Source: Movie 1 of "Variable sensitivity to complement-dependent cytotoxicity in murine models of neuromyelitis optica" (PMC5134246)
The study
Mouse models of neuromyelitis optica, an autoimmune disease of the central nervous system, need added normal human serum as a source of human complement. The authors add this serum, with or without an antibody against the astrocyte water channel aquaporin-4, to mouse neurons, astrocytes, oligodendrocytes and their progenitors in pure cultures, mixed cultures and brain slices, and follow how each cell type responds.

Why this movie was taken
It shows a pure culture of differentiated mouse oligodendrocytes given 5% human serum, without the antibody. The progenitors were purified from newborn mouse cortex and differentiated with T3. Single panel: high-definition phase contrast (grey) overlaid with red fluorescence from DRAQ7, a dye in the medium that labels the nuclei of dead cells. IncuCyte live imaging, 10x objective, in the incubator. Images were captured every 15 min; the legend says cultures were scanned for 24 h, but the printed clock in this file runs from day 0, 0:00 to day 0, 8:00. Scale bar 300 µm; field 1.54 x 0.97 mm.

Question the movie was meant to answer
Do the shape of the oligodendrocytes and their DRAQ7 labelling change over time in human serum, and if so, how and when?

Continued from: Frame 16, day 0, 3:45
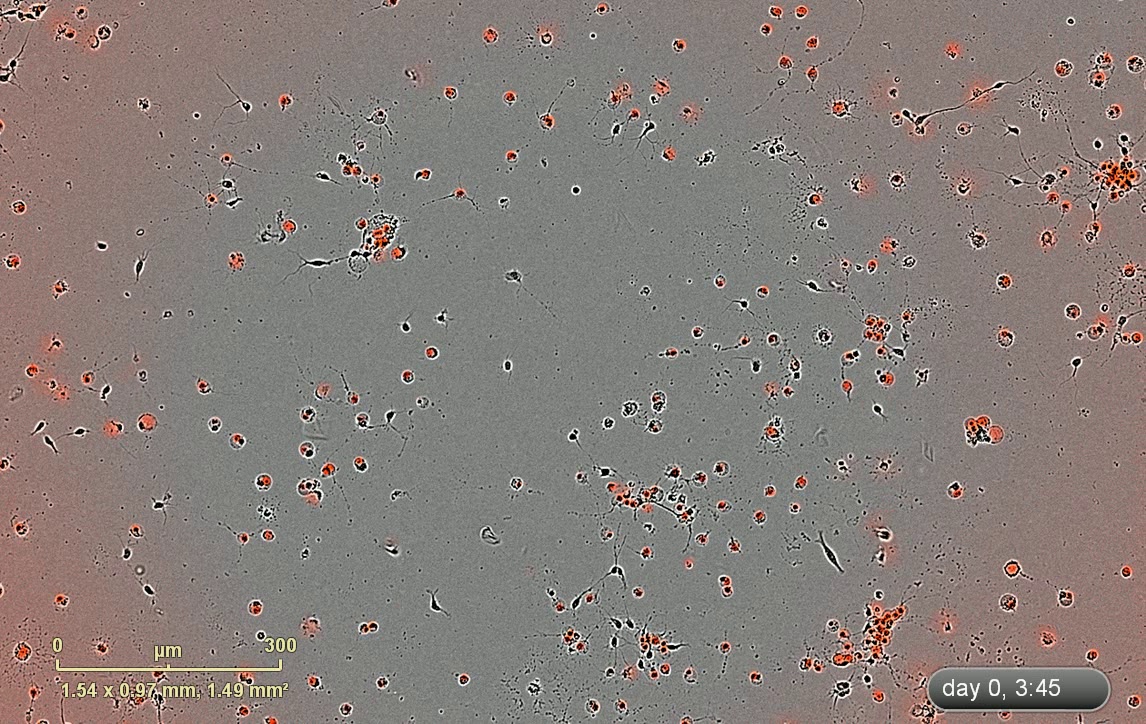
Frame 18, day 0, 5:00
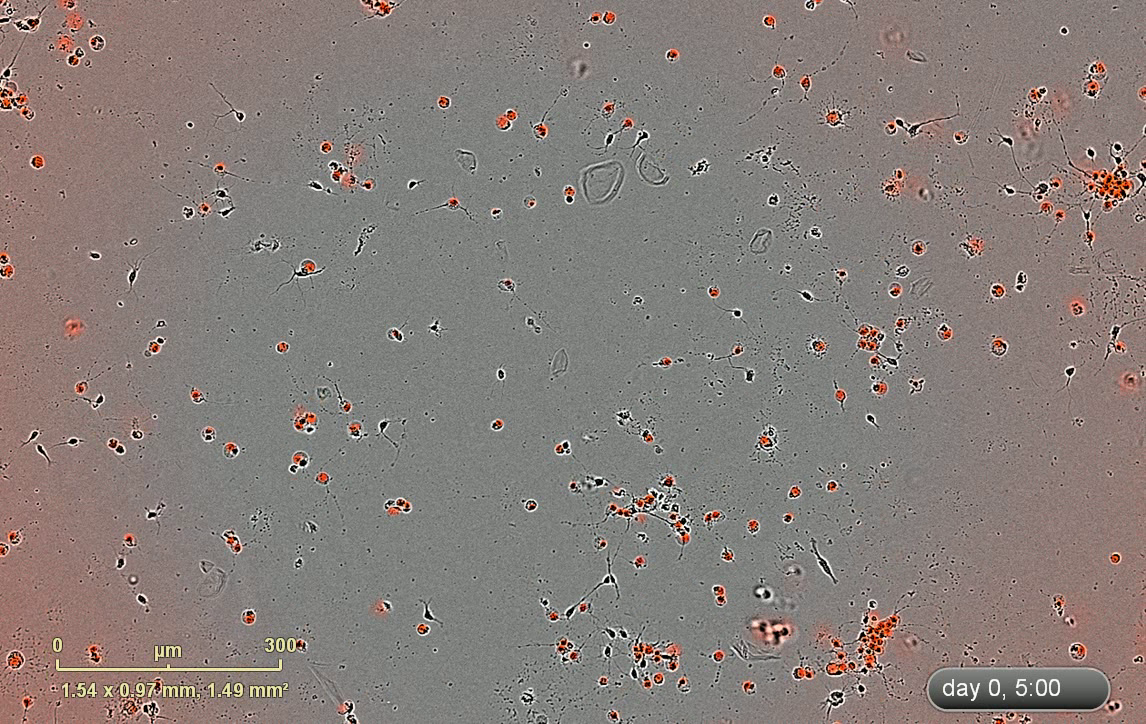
The oligodendrocyte culture now loses dead and weakly attached cells in bulk. It changes little by 4:00, but by 5:00 about half of the labelled bodies are no longer where they were, and many labelled bodies sit at new positions. The large left-hand cluster and the small swollen clump at right have gone, leaving process fragments or bare substrate, and an out-of-focus clump with DRAQ7 floats beside the lower-right cluster. Adhesion has probably failed after process loss and lysis, but the clock skips an hour and translucent flakes have appeared, so disturbance of the dish may have swept loose cells away. Missing cells therefore cannot all be counted as new deaths, nor labelled arrivals as local ones.

Lysis continues among cells that stayed. A rounded cell with a fringe, left of the mid-right clump, gains nuclear DRAQ7, and another below the upper-right cluster goes from unlabelled to diffuse signal. A cell near the centre that kept one long process had swollen without dye by 4:00 and is labelled at 5:00, so swelling came first there. The stout spindle-shaped cell and several slender cells remain attached and unlabelled, though one end of the spindle is becoming beaded. The branched cell beside the lost cluster keeps its processes, but a labelled round body now lies on it, so its own state is unclear.

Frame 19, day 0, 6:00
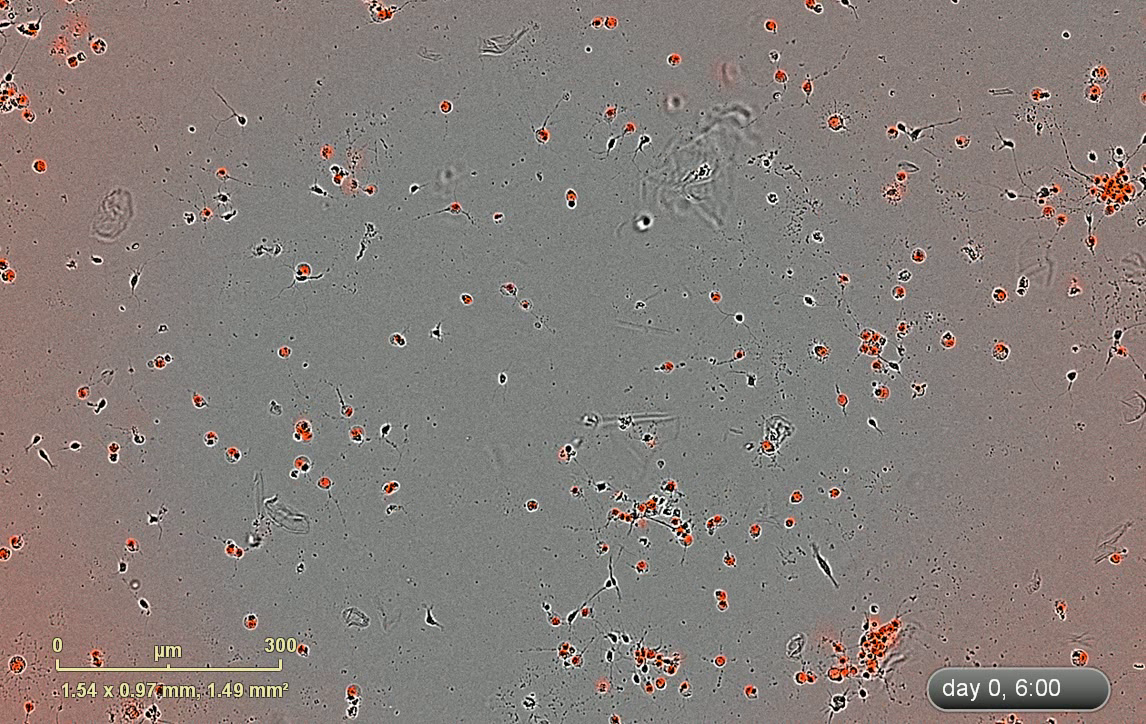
The oligodendrocyte culture is now in a slow late phase: most cells that lysed stay as labelled bodies on the dish, and few new deaths appear over this hour. Labelled bodies fall from about 123 to 112, so loss and fading now outpace new dye entry. The vulnerable cells have probably largely been used up, or the serum's lytic activity has declined; these frames cannot separate the two.

Injury still reaches some survivors. The slender cell above and left of the mid-right clump rounds up and its arms thin, and a branched cell in the left half shrinks to a compact soma with little process left. Both exclude DRAQ7, so shape loss still precedes any permeabilisation. A fringed dead cell farther right loses its DRAQ7, probably as its DNA disperses, again not recovery.

Loose cells keep moving. The floating clump and a labelled pair in the upper centre are gone, while a labelled body now sits on formerly bare substrate, probably a settled dead cell. The stout spindle-shaped cell stays attached and unlabelled, but one of its ends is now frayed.

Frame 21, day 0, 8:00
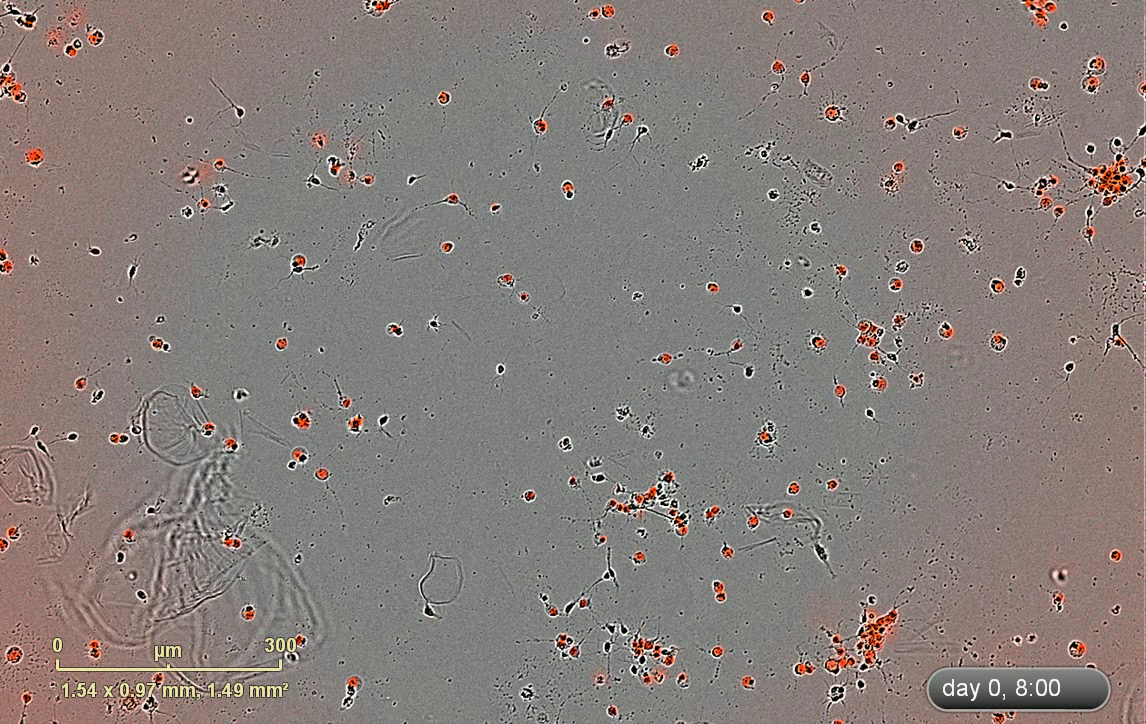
The culture has nearly reached an end state: the vulnerable oligodendrocytes are mostly dead, and over these two hours few further cells clearly take up DRAQ7, with labelled bodies steady at about 107 to 113. Most labelled bodies persist, while some continue to break down. A compact dead cell near the upper left edge loses its sharp outline between 7:00 and 8:00 and becomes an irregular labelled patch. Others fade or leave the dish, possibly helped by serum DNase digesting exposed DNA. A labelled clump appearing at the upper right edge probably drifted in.

Late shape loss is sparse: a small three-armed cell left of centre shrinks to a spiky soma by 8:00, still excluding DRAQ7. The stout spindle-shaped cell also yields: by 8:00 its soma is shorter and granular, and one end has broken into dots, though it stays attached and unlabelled and a drifting flake partly overlies it. Several slender cells remain attached and unlabelled. The branched cell beside the lost cluster still lies under a labelled body, with a more compact soma and thinner arms, so it cannot be called a clear survivor.

Survival after eight hours suggests stronger complement regulation, a different maturation stage or another cell type. Exhausted complement could also explain the plateau, and regrowth of lost arbors is not evident.

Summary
These differentiated oligodendrocytes depend on a cytoskeleton to hold their arbors and a plasma membrane to exclude DRAQ7, and in serum the two usually fail in that order. At 0:00 most arbors are extended and about 40 bodies are labelled. By 0:45 many cells retract or bead their processes, and by 1:30 round, mostly unlabelled somata prevail. Labelled bodies rise from about 54 at 1:30 to about 130 at 2:30 and level off near 150 by 3:30 to 4:00. Some dead cells swell, then their nuclear signal spreads and fades, as in lytic death. Between 4:00 and 5:00 whole clumps leave the dish and about half of the labelled bodies change place, perhaps helped by disturbance. New deaths are then sparse to 8:00, when a minority, many of them slender, still excludes dye.

Complement pores are a plausible cause: calcium entry could dismantle processes, and the membrane fails once repair does. Swelling may accompany rather than cause this, since blocking it does not stop complement killing of other nucleated cells [PMC5829068]. The antibody was absent and oligodendrocytes generally lack aquaporin-4, so natural human antibodies or direct complement activation would be needed. The movie does not identify the trigger.

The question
Yes, both change. Shape changes first: arbors are mostly present at 0:00 and 0:15, clearly withdrawing by 0:45, and lost from most cells by 1:30. DRAQ7 labelling follows, spreading among rounded cells mainly from 1:30 to 3:30, and labelled bodies outnumber unlabelled ones at 8:00. The answer is clear for the order and timing in this culture over eight hours. It is partial otherwise: the clock stops before 24 h, later steps are an hour apart, and cells detach or lose dye. None of the movies examined is a serum-free or heat-inactivated control, so serum or complement cannot be assigned as the cause.

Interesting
1. Arbor loss precedes dye entry by a variable lag, from within one 15-min interval to an hour or more. This could mean sublytic injury opposed by membrane repair. The lag is clear; the mechanism is a guess. Calcium imaging, calpain inhibition, and C6-depleted serum with C6 restored would test it.

2. Some labelled nuclei disperse within about 15 to 30 minutes and then fade, while others stay compact for hours, and one dead cell is seen drifting off. Endpoint counts therefore probably miss deaths. I am fairly confident of the fading, less so of chromatin release. A nuclear histone reporter, washed cultures and DNase-inactivated serum could test it.

3. Some slender cells outlast the richly branched ones. Immaturity alone is unlikely to protect them: in the paper's pure progenitor movie with the same serum, labelled bodies climb from about 32 to 132 by 2:00 and stay near 145 to 8:40, although some progenitors also survive. They may be another cell type or better protected. Confidence is moderate: by 8:00 the spindle-shaped cell is granular with one end broken up, and a labelled body lies on the branched cell beside the lost cluster. Staining survivors for PDGFRα, MBP, GFAP and complement regulators, then adding fresh serum, would separate resistance from complement exhaustion.

